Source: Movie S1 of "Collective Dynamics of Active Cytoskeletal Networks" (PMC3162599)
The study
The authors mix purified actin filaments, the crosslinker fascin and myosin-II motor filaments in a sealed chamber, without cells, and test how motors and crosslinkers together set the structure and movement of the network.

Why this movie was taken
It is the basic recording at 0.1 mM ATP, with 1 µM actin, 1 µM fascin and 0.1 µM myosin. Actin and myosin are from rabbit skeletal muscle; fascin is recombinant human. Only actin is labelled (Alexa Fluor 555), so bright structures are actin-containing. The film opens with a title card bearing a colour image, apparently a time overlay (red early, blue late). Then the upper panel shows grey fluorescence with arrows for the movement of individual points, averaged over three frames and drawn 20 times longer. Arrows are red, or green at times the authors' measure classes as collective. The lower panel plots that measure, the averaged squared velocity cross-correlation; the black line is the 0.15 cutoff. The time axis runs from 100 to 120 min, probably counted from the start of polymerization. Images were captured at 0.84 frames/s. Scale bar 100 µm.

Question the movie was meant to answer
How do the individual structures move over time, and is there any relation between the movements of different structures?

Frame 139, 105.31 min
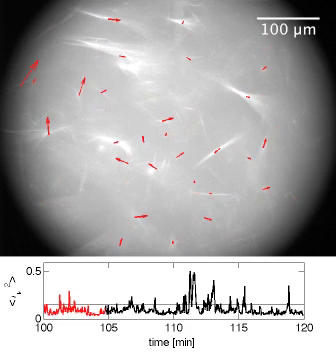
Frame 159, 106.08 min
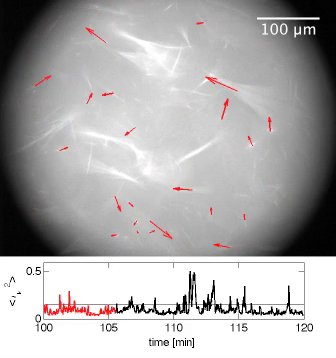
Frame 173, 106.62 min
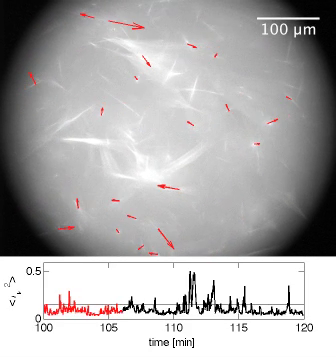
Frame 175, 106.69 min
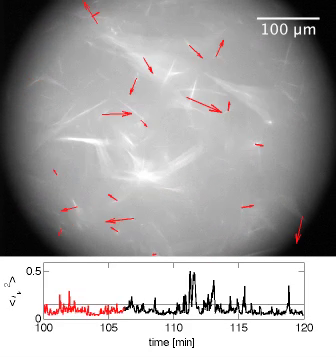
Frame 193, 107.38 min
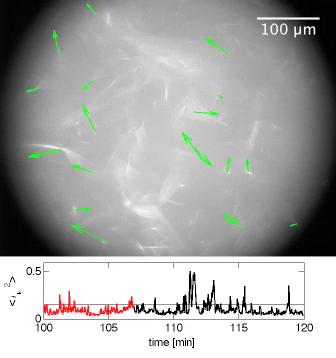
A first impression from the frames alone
Clusters assemble while correlation is low, and are displaced or dispersed at the next correlation peak: a possible load, burst and disperse cycle. Seen: three conspicuous actin clusters follow a similar sequence. The left-centre hub gathers with the measure mostly below cutoff, then opens into a fan around the peak near 106.8 min on the trace. The spiky lower aster forms, is carried toward the edge and loses its shape around the peak near 108.6 min. The lower-right cluster forms in the long quiet stretch, is carried outward during the peak near 118.8 min, then splits and fades. Established: motors can load a crosslinked network until bonds fail. Inference: assembly may store tension and coordination may mark its release, so cluster size alone would not predict coupling but the rate of cluster loss might. With three cases in one film, coincidence is possible.

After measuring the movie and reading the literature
Actin clusters may vanish after movement bursts
In one film of a cell-free actin, crosslinker and motor mix, actin clusters away from the image edge disappeared more often in the half minute after bursts of coordinated movement, but all clusters together show no clear link, and stored tension was not tested.

What could not be tested comes first: tension, focus, and repetition in a second recording at 0.1 mM ATP. The proposed cycle, in which clusters store tension and a burst releases it, therefore cannot be judged from this film. What can be judged is timing.

The three named clusters are real, but only one loosely follows the proposed sequence. The left-centre hub loses contrast across its burst yet keeps most of its actin signal for another minute, and its fan was already visible before the burst. The lower aster starts to decline just before its burst and is cut by the field edge. The lower-right cluster gains signal through its burst and fades half a minute later.

I then tracked all prominent clusters. Pooled, 81 tracks show at most a weak excess of losses in the 30 s after 11 strong bursts: 1.16 to 1.39 times, significant in 3 of 8 tracker settings. Survival over one minute is 36% across a burst and 39% elsewhere.

Clusters away from the edge behave differently. Their loss rate after bursts is two to three times that elsewhere, in 8 of 8 settings (p at most 0.019). It persists when link failures are reduced by flow-aided tracking, with movement speed in the model (odds ratio 2.43, p=0.013), and with any single burst left out. Eight of 11 bursts have at least one such loss; two of the three named bursts have none.

Several results weigh against this. I chose the interior subset after the pooled test was null, an earlier central lag test was null, edge clusters show nothing, and windows before bursts are also somewhat raised. A pixel measure of loss rose at 8 of 11 bursts (p=0.052), but gain rose too over time and both links vanish with speed held constant. Bursts are fast, so that control may hide a real effect.

Seen, then, is a post-hoc timing link in one film. Rupture, merging and drifting out of focus were not told apart. Loss mainly follows bursts, so loss as their trigger is not shown.

The source paper describes forced unbinding, disintegration and collective phases, and says coordination does not alter the steady state. Its Figs 1-3, S1 and S2, which I viewed, do not plot loss against the trace. Fig S1 shows 110 minutes of this trace, so the raw recording could test the link directly. The nearest other paper reports stop-and-go rearrangement and contraction waves. I put the interior link at about even odds, and the storage-and-release cycle at about one in ten.

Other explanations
1) Load, burst and disperse (tension stored, then released). For: first detections of clusters fall at lower correlation than shifts (0.128 vs 0.147, one-sided p about 0.03), and interior loss follows bursts. Against: 2 of 3 named cases do not fit; tension never measured; loss in the 30 s before peaks is raised in only 1 of 8 interior settings at p<0.05, so loss as the trigger is not shown. About 10%, a subset of the association.
2) Coincidence plus continuous turnover. For: all-cluster hazard mostly not significant; 60% of time is within 40 s of a strong peak, so three random losses would all fall there with chance 0.22. Against: interior result. About 40%.
3) Speed alone sets turnover. For: pixel loss follows the trace (r=0.32) and gain also does; both vanish with speed held constant (partial -0.03), and within speed thirds loss is nearly equal (0.123/0.126, 0.148/0.142, 0.172/0.165). But bursts are themselves fast, so this control may remove a real effect, and it fails for interior tracks (OR 2.43). Speed peaks away from bursts had 0 losses in 20 cluster-frames, too few to judge.
4) Leaving focus or the field. Not excluded; Methods list out-of-focus loss.
5) Display steps: affect the hub's look only.

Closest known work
PMC3162599 (source, opened): same film; forced unbinding, disintegration and collective phases, but no timing of loss to bursts. PMC3388086 (opened at passages), the nearest other paper: actin/fascin/myosin clusters rearranged by stop-and-go motion, with repeated contraction waves at high fascin; no dispersal timed to bursts. PMC4709586 (opened at passages): actomyosin asters in droplets make Poisson-timed deformations; the interface moves, clusters are not lost. PMC5783953 (abstract only): theory of pulsation with turnover. Left as new: only the interior loss-after-burst timing, if it repeats.

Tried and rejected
My first conclusion (no link; speed explains all) is withdrawn: it rested on all clusters pooled, and the interior test run afterwards contradicts it. Against the interior result: lag test null for all 78, 32 central and 28 strong losses. Power of the pooled test was 85% for a doubled hazard and 44% for 1.5x; not computed for the interior set. Pre/post pixel test: loss rises at 8 of 11 peaks (p=0.052; mean p=0.076), gain at 6 of 11 (p=0.52), net 7 of 11 (p=0.079). Global clumping curves were spoiled by display steps. The first lower-right track was mis-seeded and redone. Checks that worked: flow coherence matches the authors' trace at zero lag (r=0.56); the tracker picks up all three named clusters. In S3, pixel loss follows speed (r=0.70), and coherence >0.25 occurs in 1.2% of frames against 5.7% in S1. Further searches gave no closer match.

